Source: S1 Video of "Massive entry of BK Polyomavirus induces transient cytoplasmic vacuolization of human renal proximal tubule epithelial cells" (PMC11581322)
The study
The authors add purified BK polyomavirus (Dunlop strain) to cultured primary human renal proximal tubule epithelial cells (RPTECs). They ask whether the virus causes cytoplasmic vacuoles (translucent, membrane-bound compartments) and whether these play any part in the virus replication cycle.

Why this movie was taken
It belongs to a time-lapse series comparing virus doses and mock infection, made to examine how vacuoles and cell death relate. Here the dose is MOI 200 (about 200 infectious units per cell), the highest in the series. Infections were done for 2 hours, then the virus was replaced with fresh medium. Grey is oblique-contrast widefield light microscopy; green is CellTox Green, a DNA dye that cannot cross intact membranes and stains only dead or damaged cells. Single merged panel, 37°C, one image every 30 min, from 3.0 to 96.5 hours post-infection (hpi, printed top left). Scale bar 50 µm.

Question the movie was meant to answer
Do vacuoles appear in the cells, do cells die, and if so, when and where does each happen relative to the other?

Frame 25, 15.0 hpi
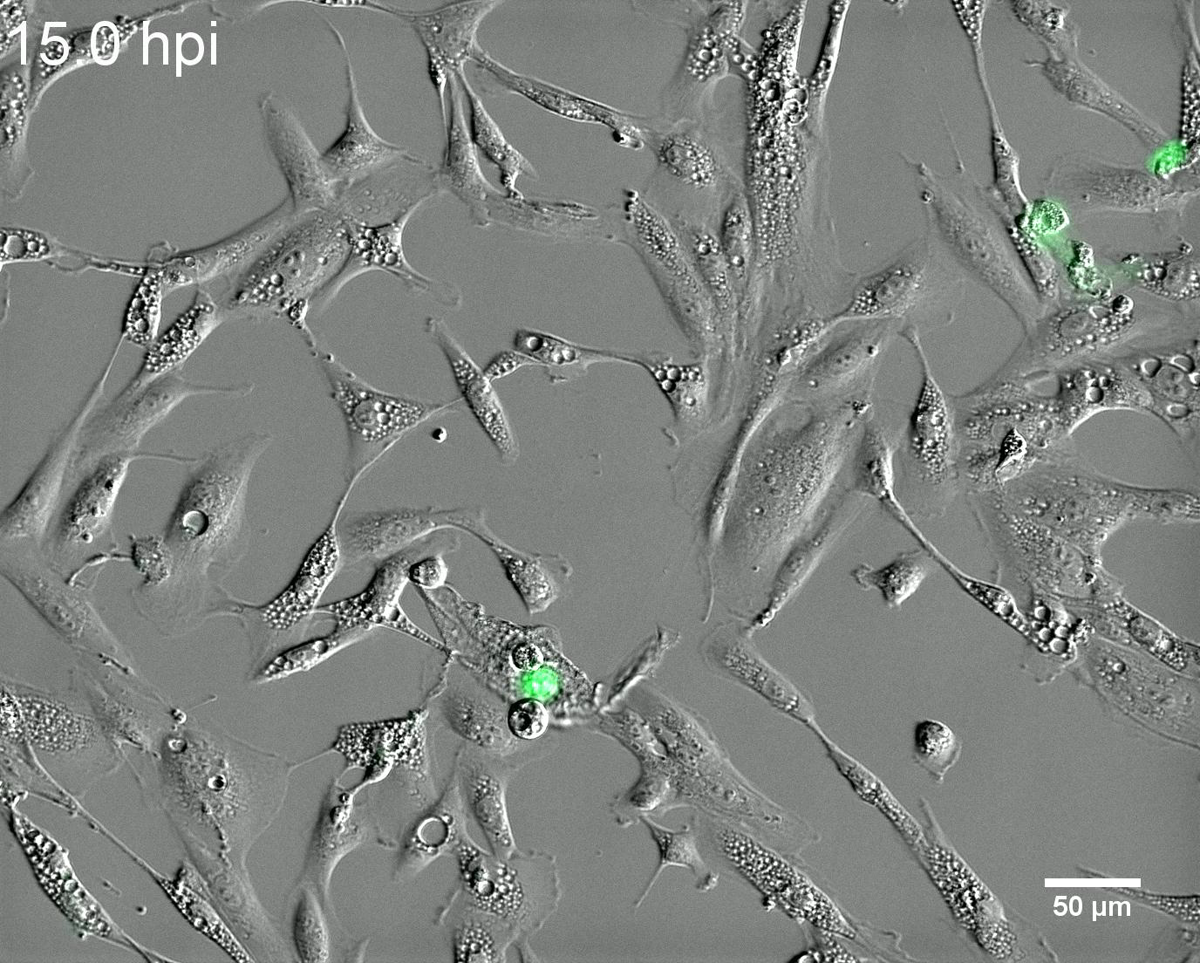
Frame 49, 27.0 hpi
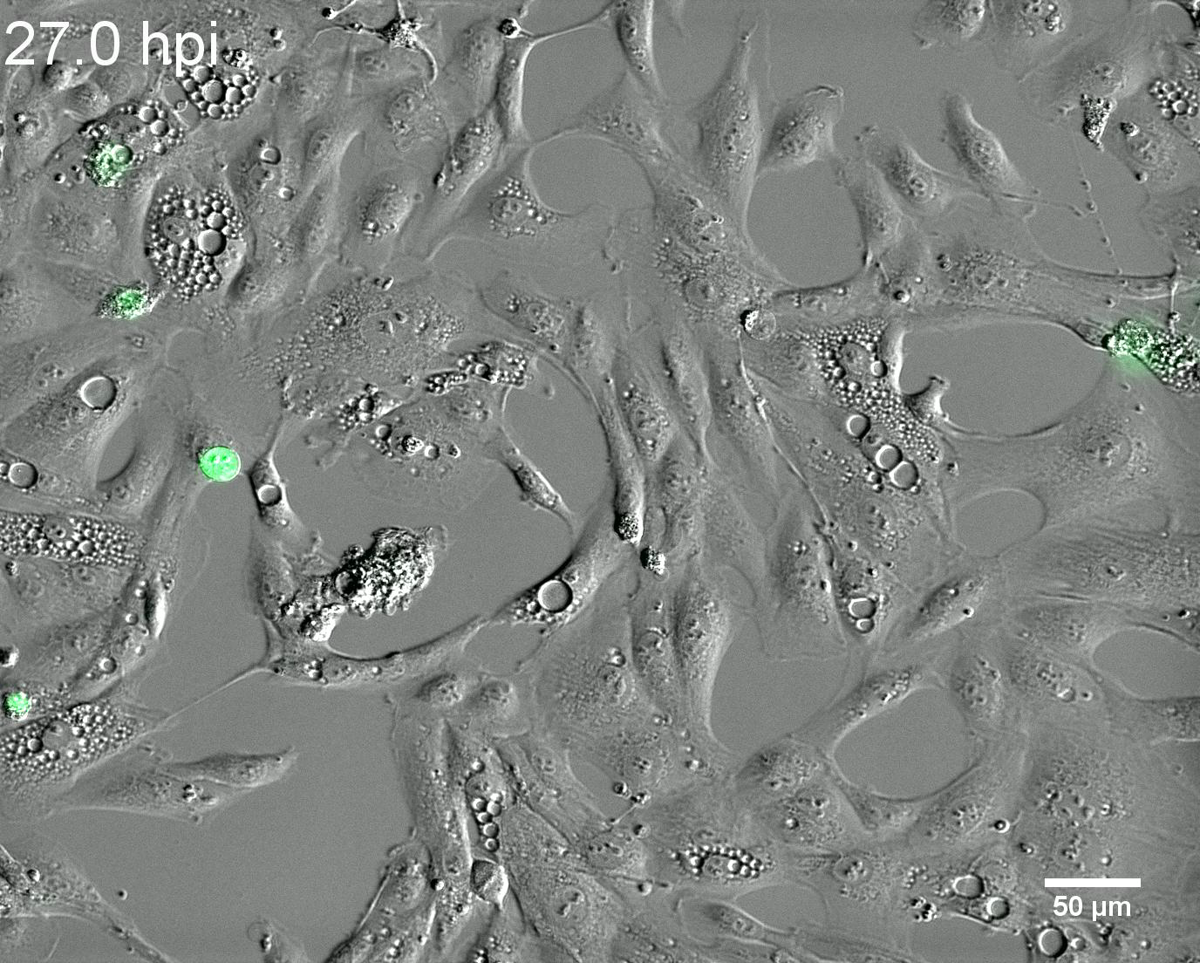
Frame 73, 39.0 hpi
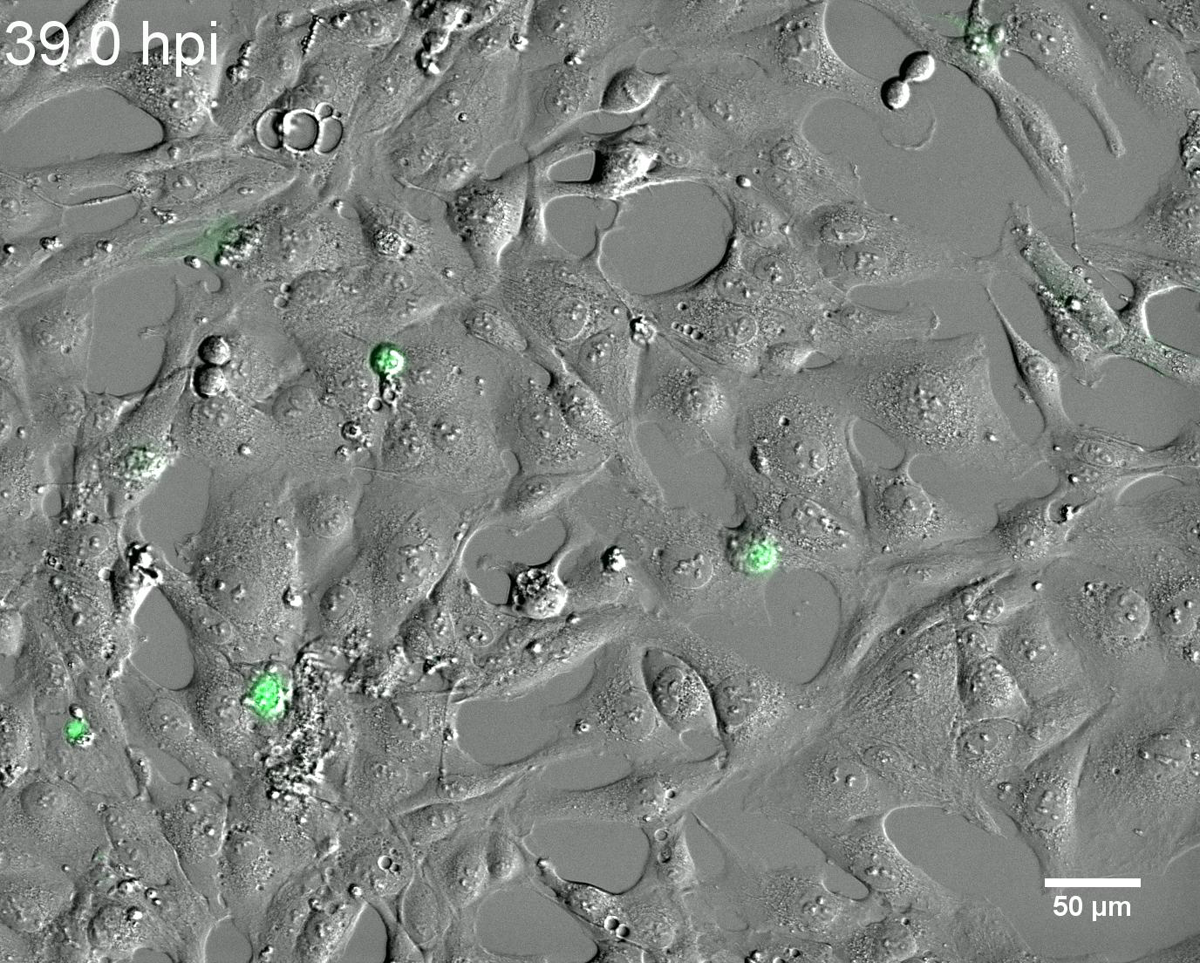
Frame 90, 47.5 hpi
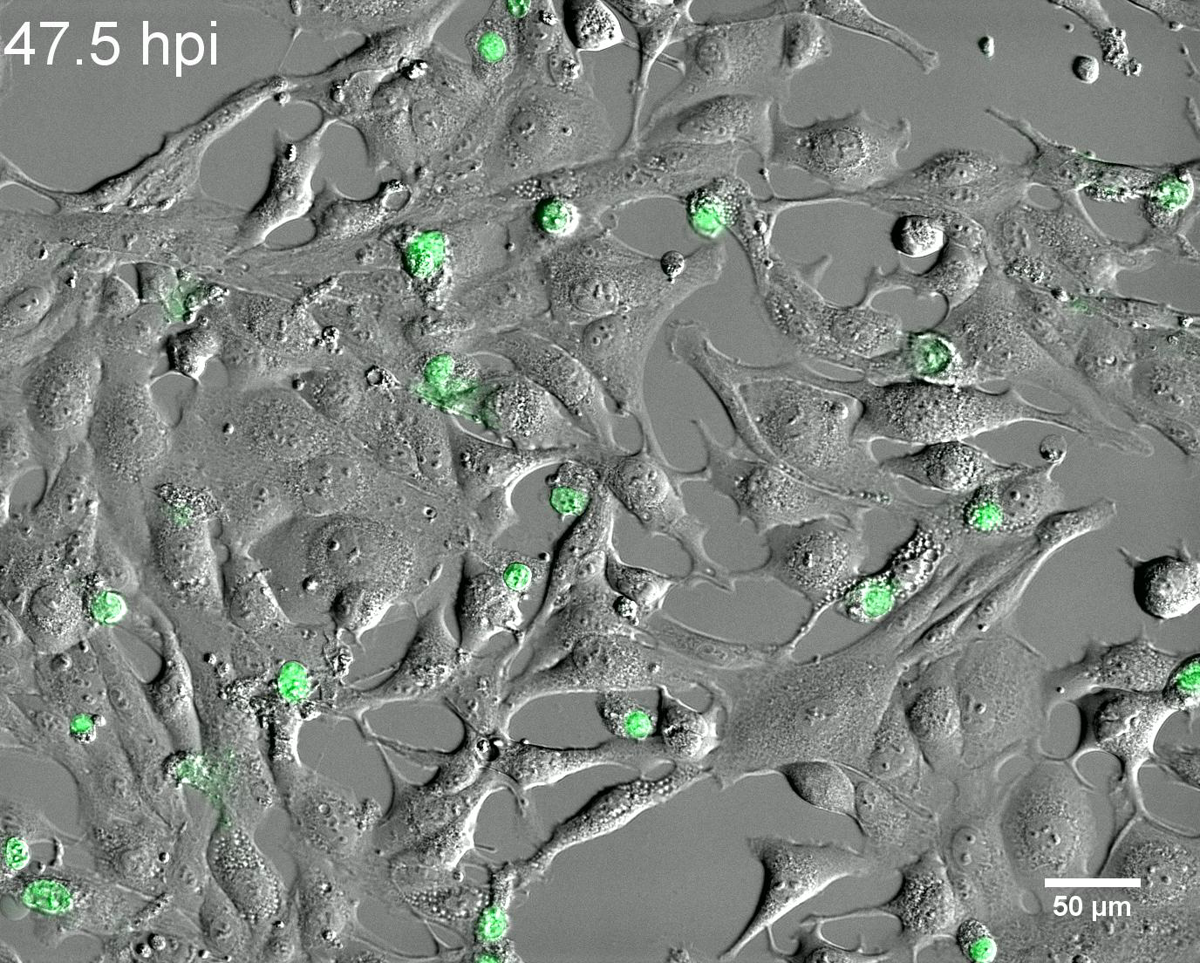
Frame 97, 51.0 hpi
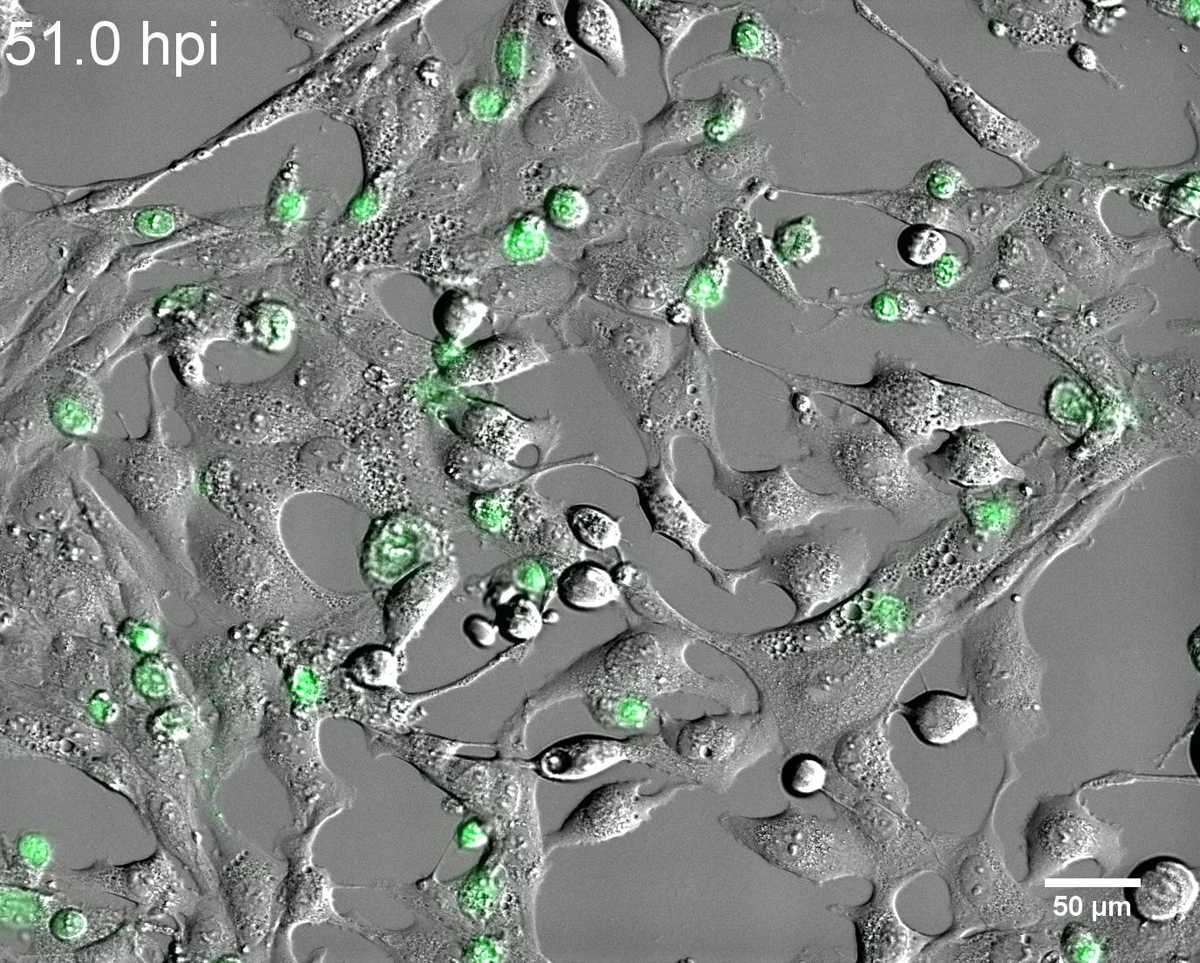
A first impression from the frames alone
A massive early vacuole wave is cleared by living cells about a day before mass death. Frames: vacuoles enlarge from about 8 to 16 hpi, recede by 27 to 29.5 hpi and are almost gone by 39 hpi, while the cells stay spread and exclude CellTox Green. Stained bodies multiply only from about 43 to 47.5 hpi, and the last holdout with giant vacuoles loses them without evident staining. Established: high-multiplicity SV40 can cause an early transient vacuolation during entry. Inference: this wave is a reversible endolysosomal response to incoming particles and not the start of death. Growth of the sheet may also dilute vacuolated cells.

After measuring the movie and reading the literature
Early virus-induced vacuoles clear before mass cell death
In the one highest-dose movie, kidney cells fill with fluid vacuoles within a day and mostly lose them before widespread death, as the source paper reports; three of three cells followed cleared their vacuoles unstained, but at least one of the three died about an hour later.

What could not be tested comes first: whether cells with the largest early vacuoles die sooner. That needs many labelled cells followed to death; here only three could be followed, and they do not agree.

When renal tubule cells are flooded with BK polyomavirus, clear vacuoles fill their cytoplasm long before the infection kills the culture. In the single MOI 200 movie the vacuolated area rose from 2.9% of the field at 3 hpi to 12% at 18-21 hpi, fell to 6.2% by 30 hpi and reached 4.9% at 42 hpi, part of it debris (frames). Mock gave 0.4-1.9% and MOI 10 0.8-2.5% over the same hours. The MOI 1 movie, with different contrast, read 2-4% and then 5-6% at 33-36 hpi, so it is not a clean negative. CellTox-positive bodies stayed at 3-9 until 39 hpi, slightly above mock (0-2), then climbed to 14 at 42, 26 at 48 and 59 at 54 hpi. The vacuole peak leads the death wave by about a day; clearance leads it by only 6-12 h.

Clearance happens inside intact cells. All three followed cells shrank or lost their vacuoles while unstained. One cleared two large vacuoles by 34 hpi and died only at about 52-53 hpi. The second cleared by about 39.5 hpi, then its identity was lost; a nearby cell stained at 42.5 hpi. The third, the reader's last holdout, kept a vacuole about 23 µm wide until 44 hpi, lost it by 48 hpi, and the cell at that place was CellTox-positive at 48.5 hpi, two frames beyond the quoted window. A neighbour stained at the same frame, so the general death wave explains it as well. Growth of the sheet adds some dilution but cannot account for loss within single cells.

Seen: rise, fall and in-cell loss of vacuoles before mass death. Not seen in the movie: cause and mechanism. For those the paper supplies evidence: virus-like particles alone give a transient early wave, and the text reports endolysosomal markers and block by receptor removal, neutralising antibody or bafilomycin. Its statement that vacuolization does not increase lysis was tested on the late wave at MOI 1.

The authors describe this movie in the same terms: early vacuoles mostly gone before 36 hpi, death from around 40 hpi, with stills in Fig 9A. A comparable early, transient vacuolation is cited for SV40 in PMC4807364. The finding is real and already stated in the paper's title; the curve and three cell histories are all that is added.

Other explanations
1) Dilution by growth of the sheet: the coverage proxy rises 0.71 to 0.93 between 18 and 42 hpi while vacuolated area in the field falls about 2.4-fold, and 3 of 3 followed cells lose vacuoles individually. Partial contributor; about 5% as main cause.
2) Selective death or detachment of vacuolated cells: stained bodies stay at 3-9 to 39 hpi, but that exceeds mock (0-2), some lie beside vacuolated cells, and an unstained dead-looking clump persists. Minor contribution likely; about 7% as main cause.
3) A large or long-kept early vacuole hastens death: compatible with cell C (stained within about 1 h) and perhaps B; against, a neighbour of C stained at the same frame and cell A lived about 19 h. Undecided with n of 3; about 15%.
4) Focus or display artefact: mean red level steady at 126-127, no wave in mock. Under 2%.

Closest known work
PMC11581322 (source, opened): same movie, same conclusion and times. Left as new: only an area-time curve and three single-cell histories, no new biology. PMC4807364 (opened around keywords) is the nearest outside paper: it cites transient early vacuolization by infectious or UV-inactivated SV40 at high input and shows VP1-GM1 binding triggers vacuoles; differs in virus and cell, and its high-multiplicity vacuoles can last for days. Not opened, search listing only: PMC7650553 (SV40, vacuoles with Ras-MAPK signalling, death and release), PMC10491296 (polarized tubule cells and BK virus), PMC8610251 (lysosome coalescence on PIKfyve inhibition).

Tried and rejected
A shaded-disc matched filter for single vacuoles fired on cell edges and more in mock (3122) than in vacuolated frames (2483-2526). A closed-rim version gave 175 in mock against 219-288 at MOI 200 and missed obvious vacuoles. Both dropped as unable to separate known cases; the texture measure separated mock from vacuolated frames and was kept. A multi-process run printed nothing and was repeated. Whether an early-wave cell vacuolates a second time was checked in one cell: it became only granular at 46-50 hpi before rounding, so not claimed.

